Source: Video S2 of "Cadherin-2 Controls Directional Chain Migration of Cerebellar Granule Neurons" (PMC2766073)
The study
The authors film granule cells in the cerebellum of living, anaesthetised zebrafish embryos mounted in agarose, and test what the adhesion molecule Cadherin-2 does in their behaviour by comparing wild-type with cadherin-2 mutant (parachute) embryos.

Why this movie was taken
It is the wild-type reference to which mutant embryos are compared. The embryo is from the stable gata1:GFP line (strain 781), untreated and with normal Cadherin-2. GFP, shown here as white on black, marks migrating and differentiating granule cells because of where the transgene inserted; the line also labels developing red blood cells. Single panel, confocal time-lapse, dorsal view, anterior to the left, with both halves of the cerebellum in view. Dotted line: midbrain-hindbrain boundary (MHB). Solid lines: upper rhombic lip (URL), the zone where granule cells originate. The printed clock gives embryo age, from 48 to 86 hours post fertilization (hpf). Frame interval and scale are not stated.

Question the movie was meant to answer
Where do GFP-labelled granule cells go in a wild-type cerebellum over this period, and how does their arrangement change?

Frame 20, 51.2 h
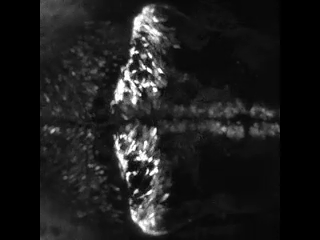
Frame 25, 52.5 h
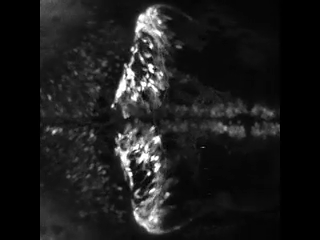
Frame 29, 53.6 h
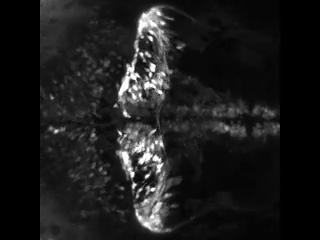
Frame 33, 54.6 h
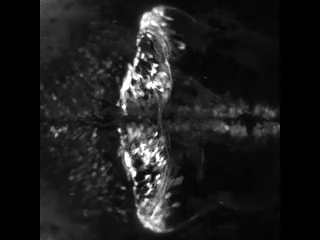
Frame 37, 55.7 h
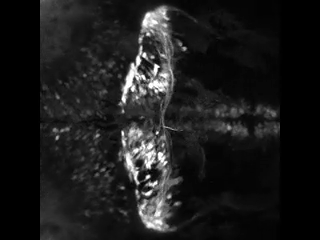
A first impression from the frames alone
Traceable cells move laterally early, yet the lateral territory ends nearly empty of bright somata. From 50 to 60 h followed cells mainly travel lateral or anterolateral, but by 77-86 h bright somata are medial and lateral regions are mainly fibres. No return stream is visible. The early lateral travellers may dive ventrally along the boundary, lose GFP, die, or be outnumbered by later medial settlers. Each gives a different picture of the routes, so the final pattern cannot be read directly from the early tracks.

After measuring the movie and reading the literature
Outer cerebellum looks emptied but keeps its cells
In one normal zebrafish cerebellum, early granule cells move sideways and the outer territory later looks empty of bright cells, but dimmer cell-like spots remain there, fitting the lateral granule-cell cluster the source paper already describes; most individual travellers could not be followed to the end.

The limits come first. Whether the early lateral travellers end up in the lateral cluster needs 3D tracks or photoconversion, and neither can be run on a 2D projection. The nearest available test, following each cell forward to frame 117 and back, succeeded for 3 of 8 travellers. The individual fate of most travellers is therefore open.

The first reader's picture is half right. Granule cells do move outward early: the left-right kymograph shows outward streaks in both halves until about frame 60, and among tracks starting near the midline in frames 16-30, 14 of 39 go lateral, 3 medial and 22 stay. The outer territory does lose its bright signal: pixels above 150 in the outermost band drop from 657 to 57 between frames 16 and 117, against 966 to 821 medially, within one gain setting. Since lateral light falls absolutely, later medial settlers alone cannot explain it.

The territory is nevertheless not empty. Spots defined by local contrast number about 23 at frame 18, 28 at frame 50, 21 at frame 116 and 22 at frame 148, while a fibre-only strip gives almost none late in the movie. Of 21 lateral spots present at frame 60, 11 pass the round-trip test and none of those moves more than 8 pixels toward the midline; 10 are unresolved. Seven of nine unsaturated ones dim, to a median 0.77, against 0.85 and 0.92 nearer the midline; from frame 70 the gap is smaller (0.86, 0.96, 0.97). Two of nine brighten. Lateral dimming per cell is thus modest, and loss of the early diffuse haze must account for part of the fall. Earlier cell-following in a check was weaker than I first stated, because seeds merged and one jumped.

A second wild-type movie, S4, shows lateral tracks and a late dim lateral tip, with shifting field and gain.

The source paper supplies the ordinary reading. Cells turn laterally at the boundary and form a dorsomedial corpus cerebelli and a ventro-lateral eminentia granularis, the latter a hazy lateral patch at 96 h. Its marker stains show strong lateral granule-cell patches in wild type at 4 and 6 days, few dead cells at 4 days, and no loss of donor cells over 40 h. A lasting lateral population is therefore known.

Best reading: the lateral territory remains populated, under-displayed in dorsal projection. Whether dimming is depth, bleaching or lower GFP is untested, as is whether some travellers went ventrally out of view. What is left beyond the paper is a small measurement in one embryo, not a new behaviour.

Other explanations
(Not mutually exclusive.) Ventral movement out of clear view: 35% for a sizeable fraction. For: the early diffuse lateral mass is largely gone by f117, 10 of 21 spots and 5 of 8 travellers cannot be followed, the cluster is called ventro-lateral. Against: persistent spots.
GFP decrease or bleaching in lateral cells: 30% as a contributor. For: 7 of 9 resolved spots dim. Against a large effect: from f70 the ratio (0.86) is close to the others (0.96, 0.97). Depth cannot be separated.
Outnumbering by medial settlers as the only cause: <5%; lateral light falls absolutely and medial bright area does not rise.
Death as main cause: about 5%. Paper counts 2.0+/-1.2 dead cells in wild type at 4 dpf and no drop in donor cells over 40 h, lateral granule markers persist. No death stain covers this movie.
Return to medial: about 5%; 0 of 11 resolved from f60, 1 of 10 from f50, but unresolved spots are not tested.
Display artefact alone: <5%; the fall runs inside one gain block (f16-117).

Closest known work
PMC2766073 (source, passages and figures opened): same lateral route, two clusters, lateral cluster ventral and hazy; what is left is only the measured fall of lateral bright signal during 50-77 h with spot number nearly constant. 
PMC13249537 (passages opened): separates caudolateral (eminentia granularis, lobus caudalis) from rostromedial granule cells by their axons; supports two territories, nothing on dimming. 
PMC3685596 (passages opened): later-stage granule precursors go dorsolaterally then ventrolaterally; similar geometry, older fish. 
PMC2764855 (opened): synopsis, nothing on this. 
PMC7843939 (word search): only a reference-list hit. 
Source refs 24 and 25 (pathway papers) were not read.

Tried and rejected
Patch tracker: many starts collapsed onto the same end points. Greedy following without a return check: seeds merged or jumped; replaced by the round-trip test, which lowered my claim. Even there starts share ends (21 lateral starts, 16 ends). Medial reference cells of a check were near saturation; replaced by unsaturated spots. Absolute-threshold LoG counts fall laterally but mix brightness with number. Spot thresholds 0.18 and 0.3 fire on fibres. Optical flow is mixed with drift. S3 light sums suffer from gain changes and skin.

